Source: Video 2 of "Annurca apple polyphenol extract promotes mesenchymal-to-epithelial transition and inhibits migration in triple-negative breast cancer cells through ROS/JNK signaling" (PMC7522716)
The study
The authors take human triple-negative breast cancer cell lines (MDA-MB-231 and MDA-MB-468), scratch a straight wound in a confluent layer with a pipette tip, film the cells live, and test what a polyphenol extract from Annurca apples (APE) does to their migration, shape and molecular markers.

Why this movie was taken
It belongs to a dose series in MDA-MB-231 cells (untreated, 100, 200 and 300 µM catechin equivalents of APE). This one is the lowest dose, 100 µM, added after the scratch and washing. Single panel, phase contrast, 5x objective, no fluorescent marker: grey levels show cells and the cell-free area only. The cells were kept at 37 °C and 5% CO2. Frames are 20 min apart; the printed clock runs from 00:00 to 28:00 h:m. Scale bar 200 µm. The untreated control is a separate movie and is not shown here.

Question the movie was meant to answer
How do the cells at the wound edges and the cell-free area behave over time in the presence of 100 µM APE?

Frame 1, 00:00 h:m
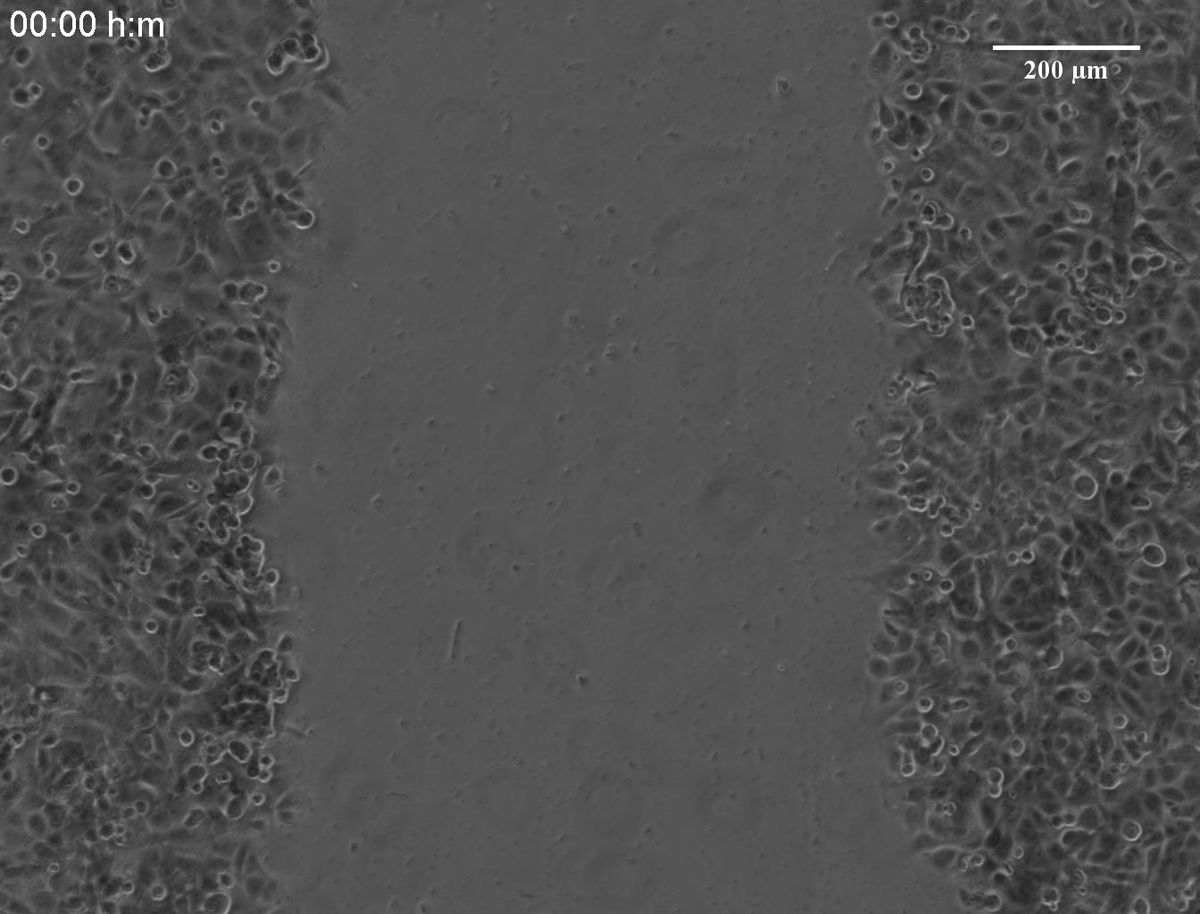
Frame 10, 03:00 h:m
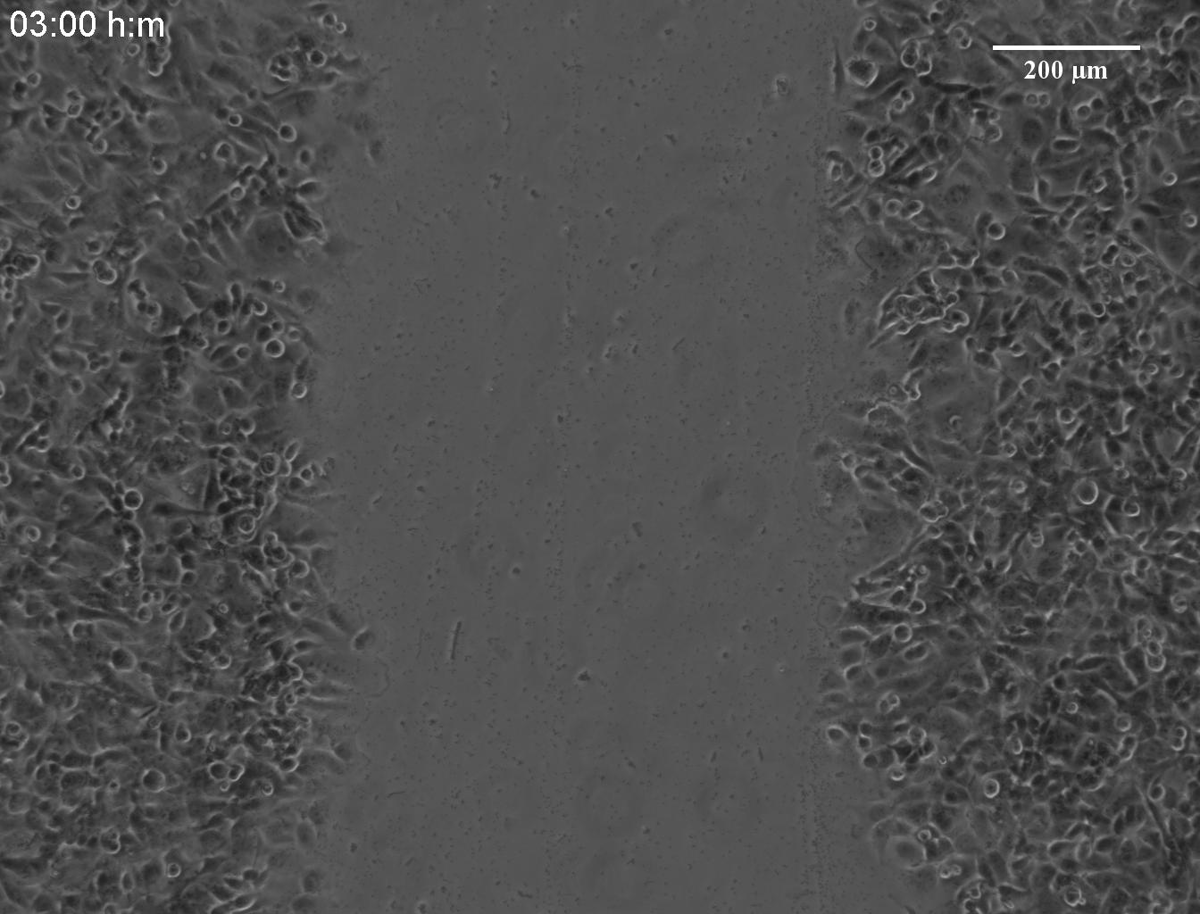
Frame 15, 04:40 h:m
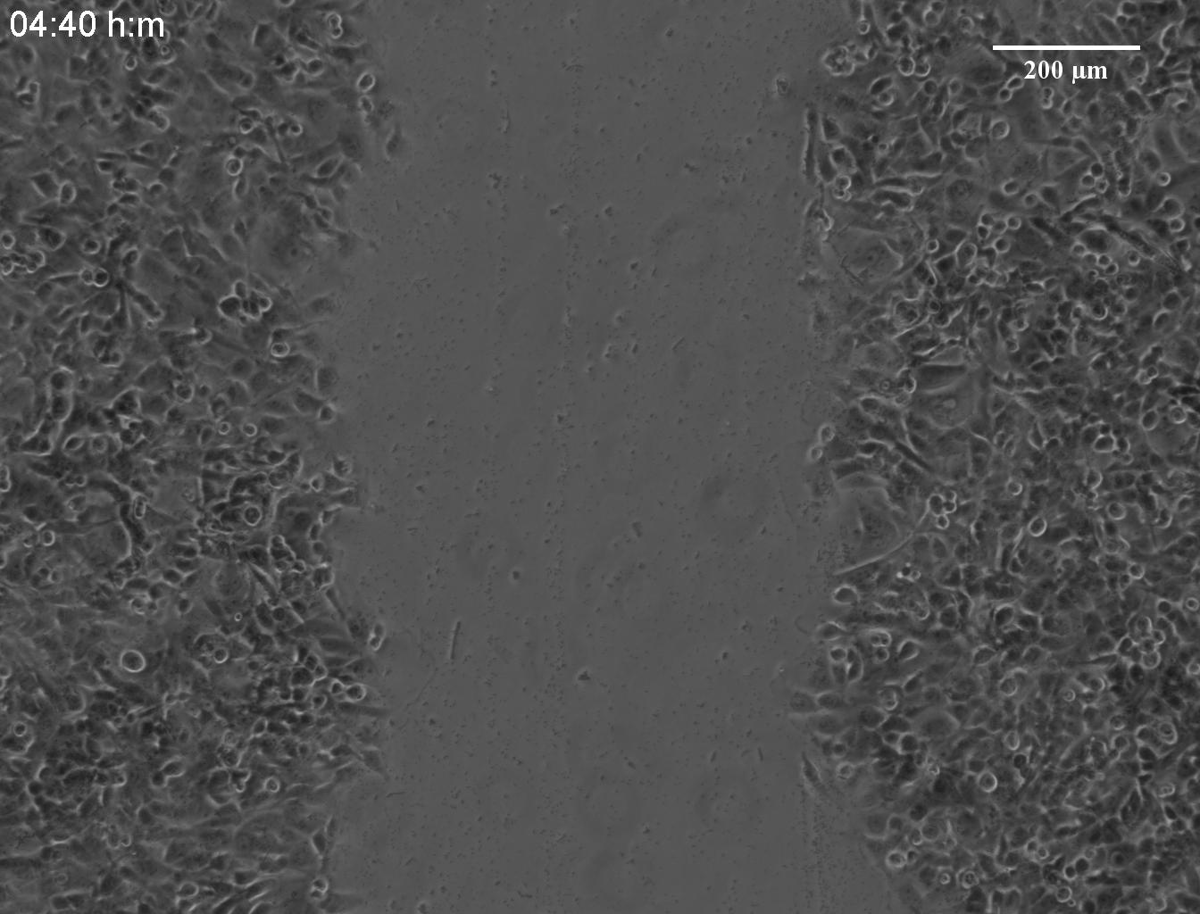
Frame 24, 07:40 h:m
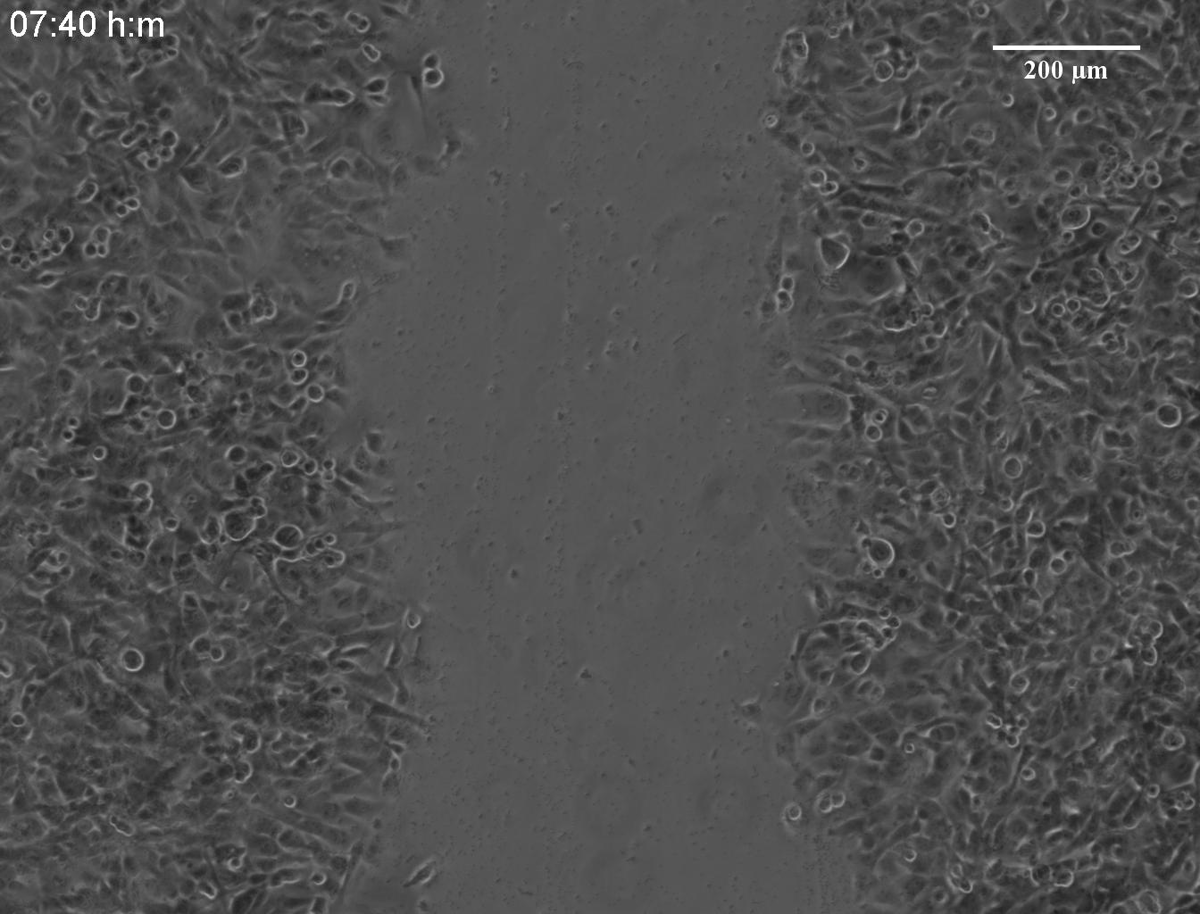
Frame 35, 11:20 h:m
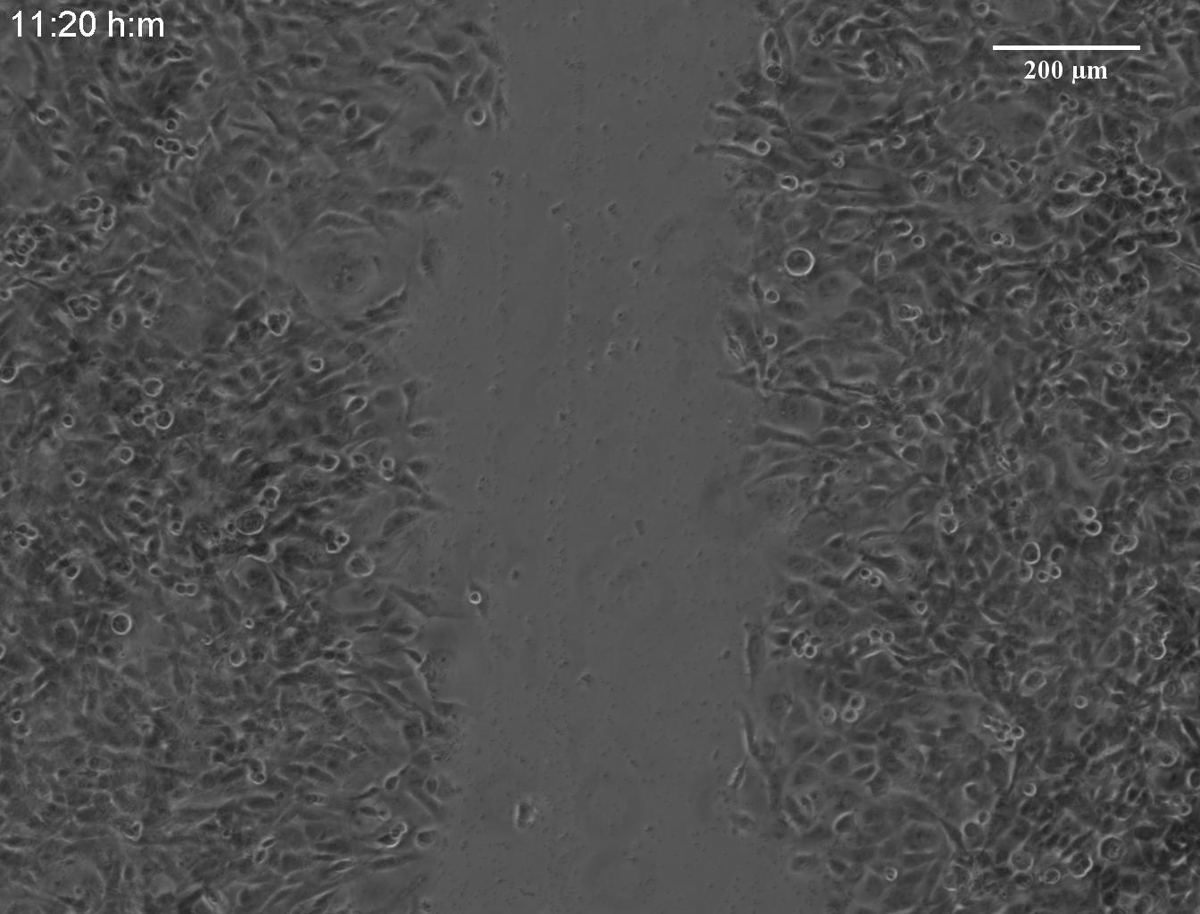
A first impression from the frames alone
Fronts advance faster than in the control, in proportion to the wider starting gap, so fractional closure matches. Earlier notes measured about 15 to 20 µm per hour per side here (start about 0.8 mm) against about 11 µm per hour in the untreated movie (start about 0.56 mm). Both closed about 60% by 15:00 and about 80% by 20:00. Fronts driven only by crawling should keep a speed set by the cells, not by the width of the opening, so matched fractional closure is unexpected. Possible explanations (inference) are a mild pro-migratory effect of the lowest APE dose, a different local cell density or scratch injury, or coincidence between single fields. The 200 and 300 µM fields closed much less, so a stimulatory low dose would make the dose response biphasic.

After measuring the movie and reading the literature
Low-dose wound edges moved faster than control's
In one film of extract-treated cancer cells the wound edges moved about a third faster than in the one untreated film, but that wound also started about 1.5 times wider, so the two closed by the same percentage, and with one film of each the cause cannot be told.

What cannot be tested comes first: there is one control field and one field at 100 µM. Two further movies opened as replicates are copies of S1 and S3. Dose and starting width change together, so cause is out of reach here.

What is seen is clear. Cells at the margins of a scratch crawl into the gap. The 100 µM gap starts at 782 µm and the control at 536; from 3 to 15 h the margins advance 15.9 and 11.9 µm/h per side, and 0.38 and 0.35 of the gap is open at 15 h. Seven of eight bands along the 100 µM wound beat the fastest control band, and nine of nine segmentation settings agree on the order. The excess lasts about 18 h and then vanishes; below 250 µm of gap it is absent or reversed.

The reader found it odd that speed scaled with width. In this pair, each front moves at nearly constant speed as its gap shrinks: a straight line fits both better than a speed proportional to the current width. That is ordinary crawling. The ratio of speeds (1.34) simply lies near the ratio of widths (1.46). Two results speak against dismissing width altogether: local speed tends to rise with local starting width in three of three treated fields, none reaching p<0.05 over 3-15 h and opposite in control, and the 200 and 300 µM fields fit the proportional form better, which drug-induced slowing would also produce.

A stimulatory low dose is weakly supported. The 200 µM margins also beat control for nine hours before stalling, but 300 µM does not. The paper's averages over several fields show 100 µM closing more slowly than control for most of the first 18 h, with an unstarred difference in rate and equal migration time. Against those averages, this control film is slow and this 100 µM film slightly fast. Variation between single fields is thus the best account, at about 60%, inferred rather than measured.

A caveat stands. The paper reports normalised closure, its supplement multiplies by half the starting width to obtain speed, and its displayed control wound is the narrowest. Widths per dose were not found, so a general imbalance is possible.

The nearest opened paper, PMC7991799, already states that edge velocity is independent of initial width; PMC10514857 warns about narrow scratches and single fields. What remains new is one instance of a known confound.

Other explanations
1. Mild pro-migratory action of 100 µM APE (about 13%). Seen: 100 µM is the fastest field over 3-15 h; 200 µM also beats control at 0-9 h (16.1 and 16.4 vs 11.1 and 11.8). Against: multi-field alpha is slightly lower (about 0.042 vs 0.046 per h, unstarred), area at tf is higher (P<0.05), migration time about equal. Untested: any second field.

2. A wider initial opening, or the larger scratch, makes fronts faster (about 13%). For: positive within-field trend in 3 of 3 treated fields, 2 of 3 wider fields faster at first. Against: negative trend in control, no p below 0.05, 300 µM (963 µm) starts at control speed (10.4 vs 11.1), and speed in the pair does not follow the current width. Width and dose are fully confounded between films.

3. Cell density or edge injury (about 12%, may also underlie the leading account). An unvalidated dark-blob count is 4-5% higher at 100 µM than control at frame 1 (885 vs 852, 951 vs 908 per mm2); 200 and 300 µM are also higher in most bands (965, 983; 925, 951) without lasting speed. Rounded cells line the 100 µM margin; not counted.

4. Scale, clock or threshold artefact (about 2%): same scale bar, 9 of 9 settings agree.

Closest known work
Nearest: PMC7991799 (opened, passages). It states that wound-edge velocity does not depend on initial width, and finds about 9-27 µm/h across lines. Same: per-side speed in µm/h as the proper measure. Differs: other treatments, many wounds; MDA-MB-231 did not appear in the passages read. Left as new: only that this APE dose series has unequal widths and that its 100 µM film outruns its control film.

PMC10514857 (opened, passages): narrower scratches close faster, single fields of view are highly variable. Differs: keratinocytes, fibroblasts.
PMC4506581 (opened, passages): replaces relative closure by Fisher-Kolmogorov fits, PC-3 cells.
PMC12578354 (opened, passages): MDA-MB-231 scratch assays, trametinib, fractional closure plus equation inference.
Not opened, abstract openings only: PMC5990758 (density sets front velocity); PMC5323077 (oleanolic acid raises MDA-MB-231 migration); PMC6736874 (APE kills MDA-MB-231).

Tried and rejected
Per-frame Otsu threshold leaked into the sheet after about 20 h; replaced by a seeded relative threshold. First sensitivity run gave no output; redone with fewer frames and coarser sampling. S9 and S10 opened as replicates proved copies of S1 and S3. My first reading, that the fronts still differ at equal remaining width, was narrowed: true in 3 of 5 bins. My first reading that local width never predicts speed was withdrawn: 3 of 3 treated fields trend positive. Control widths after about 24 h are residual segmentation and were not used. S11, S12 and the MDA-MB-468 movies could not be opened (limit of five).

